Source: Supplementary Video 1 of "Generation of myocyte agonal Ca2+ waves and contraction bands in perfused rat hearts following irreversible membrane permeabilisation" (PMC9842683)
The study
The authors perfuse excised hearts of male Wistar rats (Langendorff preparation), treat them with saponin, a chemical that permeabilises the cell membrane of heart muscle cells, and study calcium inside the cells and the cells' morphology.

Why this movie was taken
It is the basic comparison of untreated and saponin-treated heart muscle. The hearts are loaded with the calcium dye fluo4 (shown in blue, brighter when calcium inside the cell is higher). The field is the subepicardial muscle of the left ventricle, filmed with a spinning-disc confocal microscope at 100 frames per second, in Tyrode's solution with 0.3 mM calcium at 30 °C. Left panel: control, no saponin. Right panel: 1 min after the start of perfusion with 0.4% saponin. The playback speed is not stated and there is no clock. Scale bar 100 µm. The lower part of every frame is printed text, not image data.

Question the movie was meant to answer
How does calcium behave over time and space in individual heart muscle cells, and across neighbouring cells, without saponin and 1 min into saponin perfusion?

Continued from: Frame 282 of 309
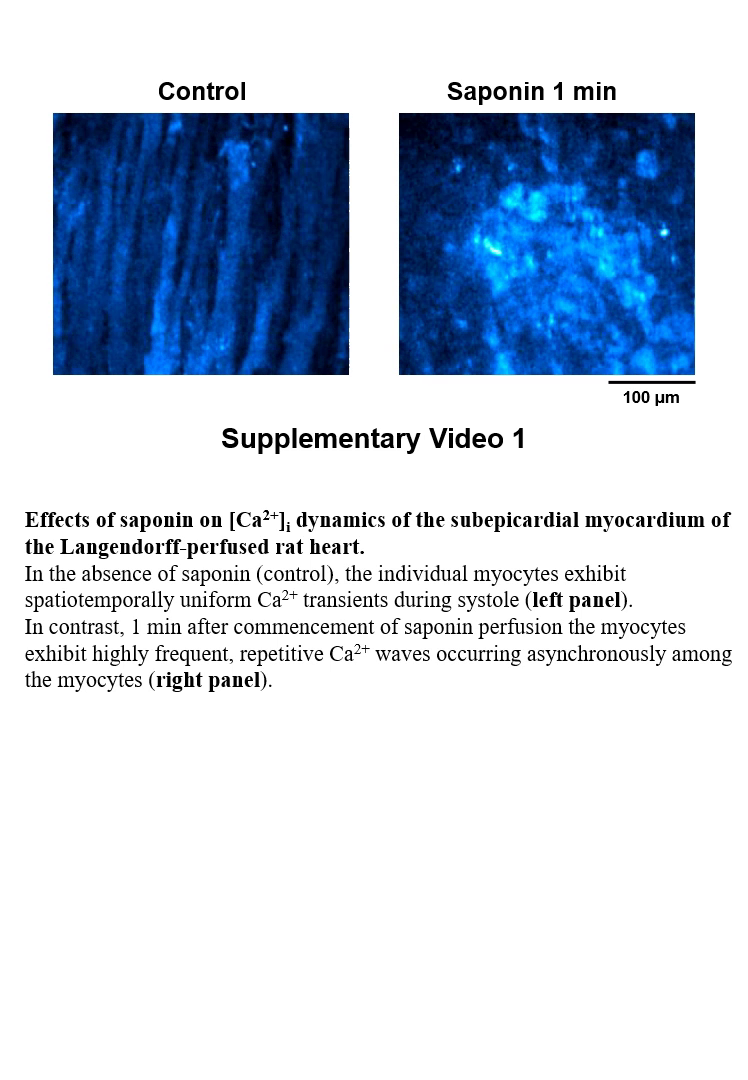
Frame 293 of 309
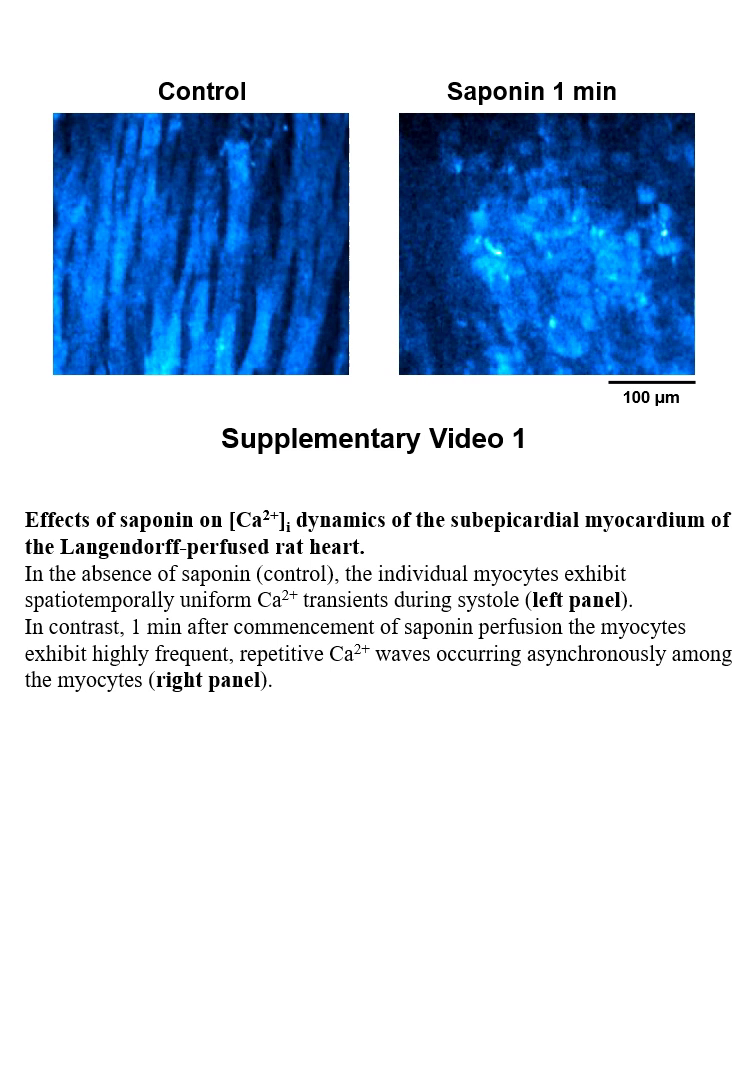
The edge cell of the saponin-treated heart sends out another two-way wave. Its compact patch opens and divides between frames 284 and 287, the origin dims, and by 293 the lower front lies about 35 µm away, moving at about 270 µm/s if no camera frames are skipped. Each followed wave has left from nearly the same place, so this part of the cell probably has the most easily triggered ryanodine receptors or the heaviest calcium leak.

Both neighbours fire in the same interval without a fixed order. The inner one flares at about frame 284. The outer one, with the fixed bright spot, gains a halo by 285 to 287 and brightens along its length by 293. The outer cell also fired with the edge cell's second wave but not with its first or third, so independent SR release seems likelier than regular cell-to-cell triggering. Meanwhile the upper border fades and the near flank strengthens, in its usual 11-frame rhythm.

The control myocytes fire at frame 293, in replay of their fifth beat, with nearly all strands brightening within one frame. A single treated cell's wave needs more than 20 frames to run from origin to strand end.

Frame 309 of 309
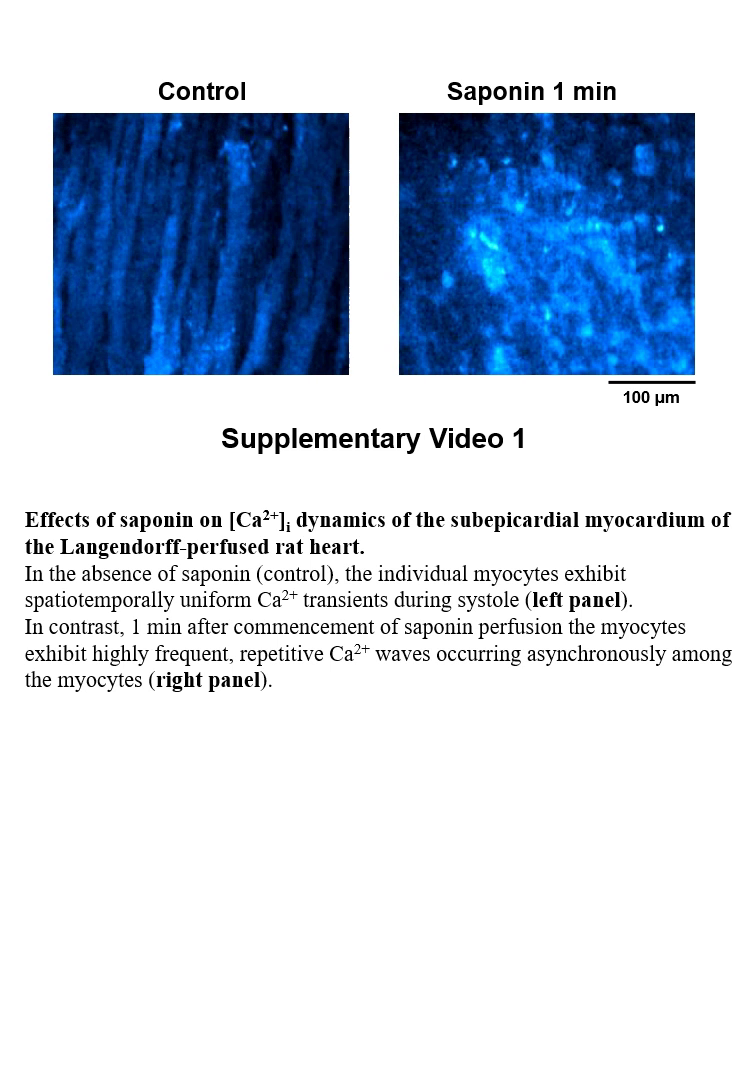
The saponin-treated myocytes keep firing on separate schedules to the end of the movie. The edge cell's lower front reaches the end of its strand at about frame 303, the outer neighbour's two fronts run to opposite parts of their cell by about 300 to 304, and the near flank fires at about 301. A strand above the central region brightens at about 304 to 306, as it has about every 12 to 13 frames, and an upper-border cell follows at 305. In frame 309 the panel jumps back to its opening image, so the block near the tissue edge, the spot on the far flank and the broader haze seen there are not new releases.

The control myocytes peak together by about 295, fall steeply until 301 and then clear calcium slowly, with no local release afterwards.

Overall, electrical triggering aligns release across control cells. In the treated heart most of the muscle releases calcium repeatedly, in waves that each stay largely within one cell and keep that cell's own rhythm. Calcium leak overloading the SR is the likely cause, but the movie measures neither sarcolemmal leak nor SR calcium.

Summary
Control myocytes share an electrical trigger. Action potentials spread through gap junctions and open ryanodine receptors along every cell almost together; SERCA and sodium-calcium exchange then clear the calcium. Fluo4 rises across the whole field within a frame or two, every 30 to 31 frames (frames 15, 45, 76, 106 and 137), and loses half its rise about 6 frames after onset. From frame 157 the control side repeats its first frames exactly, so there are five independent beats.

The saponin panel is held still until frame 152. Its myocytes then fire calcium waves out of step, probably because calcium leak overloads the SR. In one cell near the tissue edge, paired fronts leave one origin near frames 186, 224, 246 and 278, and another wave is already under way at 153. Each rhythm is confined to one cell's outline. Frame 309 is the opening image again, not new activity.

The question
The movie answers it clearly. Without saponin, calcium rises and falls along whole cells and across neighbours together. At 1 min of saponin, release spreads as waves within single cells, repeated and asynchronous, with no shared beat (frames 153–308). Nearly all of the field shows at least two releases and most of it four or more. Rates differ between cells: about every 11 frames on the near flank of the bright central region, 12–15 along its upper border, 20–40 in the edge cell and about 55–100 in some others. Fronts move at about 200–300 µm/s if each movie frame is one camera frame, two to four times the 74 µm/s reported for rat myocytes at 30 °C (PMC8706945), so skipped frames or heavy overload are possible. The cause, membrane leak with SR overload, is not measured. The companion movie fits advancing overload: waves continue at 2 min, become rare by 6 min, and by 10 min calcium signal is high and static.

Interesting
1. Repeated waves start at nearly the same place in each cell, and neighbouring cells keep very different rates. A leaky membrane patch or sensitive ryanodine receptor cluster could act as a pacemaker, with local leak setting the refill time. The shared origins are fairly certain, their cause a guess. Test: image membrane-impermeant dye entry and SR calcium there, then block ryanodine receptors.

2. The edge cell's lower fronts keep a nearly constant speed and end about 65 µm away, at a faint fixed spot. Fronts from the other side often end there too. Near frame 275 the front stops with no opposing one, so a cell end, such as an intercalated disc, explains the stop better than collision. Near frames 177, 250 and 303 a signal seems to continue beyond, so some waves may cross or set off the next cell. I am confident of the stopping, unsure of the crossing. Test: membrane and connexin43 labelling with faster imaging.

3. Treated cells show no field-wide transient in about 155 frames, roughly five control beats. Excitation may have failed, or waves may keep the SR too depleted or refractory to respond. Confidence in the cause is low. Test: image voltage and calcium together during pacing.

